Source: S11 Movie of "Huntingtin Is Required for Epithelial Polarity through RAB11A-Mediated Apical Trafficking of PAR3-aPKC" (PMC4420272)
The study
The authors ask what HTT does in epithelial polarity and lumen formation, using mouse mammary gland and 3-D cultures of epithelial cells. MDCK (dog kidney) cells grown in Matrigel form cysts, hollow balls of cells around a central lumen. The apical side of the cells faces the lumen; the basolateral side includes the outer surface.

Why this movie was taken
It belongs to a set comparing cysts expressing different GFP-tagged forms of the small GTPase RAB11A, with or without HTT depletion. Here, control (HTT not depleted) 4-day MDCK cysts were transfected with wild-type RAB11A-GFP and treated with FM4-64, a lipophilic membrane dye used to follow vesicles, for 30 min. There is one greyscale panel, presumably FM4-64; the channel is not labelled. Spinning-disk confocal, maximum projections of 50 planes (0.6 µm apart in the caption, 1 µm in the methods). Stacks were taken every 5 min for 2 h, but this file has only 4 frames, so their interval is uncertain. No clock or scale bar.

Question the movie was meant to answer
Where is the dye in a control cyst expressing wild-type RAB11A, and does its distribution change over time?

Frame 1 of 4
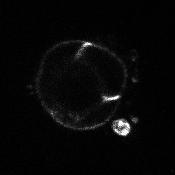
The system is a small epithelial organ in miniature: a ball of MDCK cells whose basolateral membranes face the gel and their neighbours, while their apical membranes face a central lumen. FM4-64 cannot readily cross a membrane, so it enters the outer leaflet from the medium, and tight junctions should keep it from sliding onto the apical side. To reach the lumen it would normally have to be endocytosed and carried across the cell. In other MDCK work, basolateral-to-apical cargo passes through RAB11-positive apical recycling endosomes as the last stage [PMC9768590]. This control, with HTT present and wild-type RAB11A, asks how far the dye gets along that route.

If the signal is FM4-64, the dye is now mainly basolateral. It traces the cyst's outer surface weakly and two radial cell–cell contacts strongly, probably partly because two lateral membranes lie together there. Very faint lines run from the inner ends of these contacts and may be the apical borders of two cells, but no strongly labelled lumen surface stands out. Some dye is already inside the cells on one side, as a grainy cluster that lies deeper than the basal surface and nearer the cyst interior. It could be endosomes that have begun to carry dye inward, or an obliquely cut lateral contact; individual vesicles are not resolved. The dark interior looks more like one optical section than a full projection, so dye at other depths may be missed. The intensely stained body outside is probably a dying cell or debris.

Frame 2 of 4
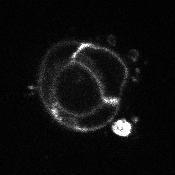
The cyst's apical domain has now gained dye: a continuous labelled membrane encloses a single central lumen, where before only traces of inner border were visible. The outer surface and the debris are brighter too, so part of this is more dye overall or a change of focus. The apical border gained more, though, rising from at most half the brightness of the outer surface to roughly matching it. The lateral contacts remain among the strongest membranes, now joined by a bright patch in the cell layer on the side that held grainy dye before.

The cells have probably endocytosed basolateral dye and passed it through recycling endosomes to the apical membrane, the step RAB11A serves in other MDCK work. Cytoplasmic signal has risen beneath parts of the apical border and beside one lateral contact, which fits dye in transit, but no vesicle can be followed across a cell. The bright patch could be dye-filled endosomes or an obliquely cut contact. Leakage through tight junctions could label the same membrane. The dim lumen does not rule this out, because FM4-64 fluoresces weakly in water.

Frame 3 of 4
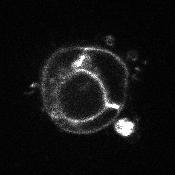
The cyst's balance has tipped toward the apical side. The membrane lining the lumen is now about twice as bright as the outer surface, having only roughly matched it before. A uniform rise in dye would not explain this, because the apical signal about doubled while the outer surface gained only about a quarter. Net delivery of basolateral dye to the lumen surface is the likely reason, though a shift in focal plane could contribute. The bright patch in the cell layer has dimmed, but a shift out of focus would explain that as well as dye leaving it.

The cytoplasm also holds more diffuse signal, reaching close to the lumen and flanking one lateral contact. This fits dye in recycling endosomes near the apical surface, where RAB11A acts in other MDCK work, but dye re-internalised from the apical membrane would look similar. That contact is now brightest toward its lumen end; whether this is tilted lateral membrane or clustered endosomes is unresolved. Junctional leakage also remains possible.

The lumen looks rounder but its area in this section is unchanged, and it is still single.

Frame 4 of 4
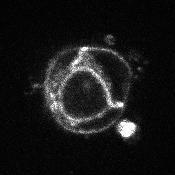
The cyst's cells now carry strong dye along the entire apical membrane: the stretch that was faint and broken in the last frame has caught up, while the already bright stretch has changed less. The outer surface has brightened too, so the apical membrane is still nearly twice as bright as it, and the balance has not shifted further toward the lumen. Dye is still being added, but apical and basolateral membranes may now be exchanging it in step.

Intracellular dye has also increased, filling the cytoplasm between one lateral contact and the lumen and forming a grainy cluster between the basal and apical surfaces on the opposite side. This fits continued basolateral-to-apical transport through recycling endosomes. The cluster lies near the patch that had dimmed, so that dimming was perhaps a change of focus, and the cluster itself could be an obliquely cut lateral contact. The smooth dark areas within cells are probably nuclei, which exclude the dye.

The lateral contact that was brightest near the lumen can now be traced from outer surface to lumen and is about equally bright at both ends. Tilted membrane or a focus shift now seems likelier than a stable endosome cluster. The lumen is more angular but similar in size.

Overall, the dye shifted from mainly basolateral to strongly apical as well, consistent with working transcytosis in this control. Junctional leakage remains untested, and HTT's role needs the depleted cysts.

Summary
MDCK cysts separate an outer basolateral surface from the apical membrane lining the lumen. FM4-64 reaches the basolateral side from the medium, and tight junctions should keep it there unless cells endocytose it and carry it across. In other MDCK work, RAB11-positive apical recycling endosomes serve the last stage of that route [PMC9768590].

In frame 1, dye labels the lateral contacts strongly and the outer surface weakly, with traces of apical border and one grainy cluster inside the cells. By frame 2, labelled apical membrane encloses a single lumen and roughly matches the outer surface, and cytoplasmic dye has risen. By frame 3, the apical membrane is about twice as bright as the outer surface. In frame 4, the last faint apical stretch has filled in and intracellular dye is strongest, but the apical-to-outer balance has levelled off. The lumen area is the same in frames 2–4.

Transcytosis is the likely cause, but no vesicle is seen crossing a cell. Exact times are unknown: intervals could be 5 min if the frames are consecutive, or about 40 min if they span 2 h.

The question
Partly answered. Assuming the signal is FM4-64, dye is mainly basolateral at first (frame 1) and later both basolateral and strongly apical, with more inside the cells (frames 2–4). The apical signal relative to the outer surface goes from at most about 0.5 to 1.2, 2.0 and 1.8. The largest relative gain is between frames 1 and 2, the balance peaks in frame 3, and frame 4 adds dye without a further shift. The distribution therefore changes over time, as expected if apical delivery works in this control. The same study's control cyst without added RAB11A shows the same order, contacts first and then a bright lumen border.

The route is not shown: junctional leakage, rising total dye and focus changes could contribute. The panel shows no separate RAB11A signal, so dye cannot be placed in RAB11A endosomes. This cyst alone says nothing about HTT's role. In the companion movie of an HTT-depleted cyst with wild-type RAB11A, no single, brightly outlined lumen appears, but that is one cyst with a different architecture.

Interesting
1. Dye is uneven within cells. The cell between the two clear lateral contacts fills with grainy signal beside one contact in frames 2–4, while the rest of it stays dark. The dark part may be a nucleus, with endosomes packed to one side of it, rather than a cell that takes up less dye. Confidence is moderate. Test: full z-stacks with GFP and a nuclear marker, measuring dye per cell.

2. The lumen is angular in frame 2, rounder in frame 3 and angular again in frame 4, at constant area, with a corner at a lateral contact that appears to shorten slightly. Junctional tension may fluctuate. Confidence is low, because a focus shift could mimic this. Test: 3-D imaging with myosin and ZO-1 markers, plus mild myosin inhibition.

3. Signal within the lumen rises from frame 2 onward, well above the surrounding gel, with a faint local haze near one apical border. It could be shed membrane vesicles carrying dye, dye leaking in and binding luminal material, or out-of-focus apical membrane. Confidence is low. Test: high-resolution z-stacks with an apical marker such as podocalyxin, and electron microscopy of lumens.

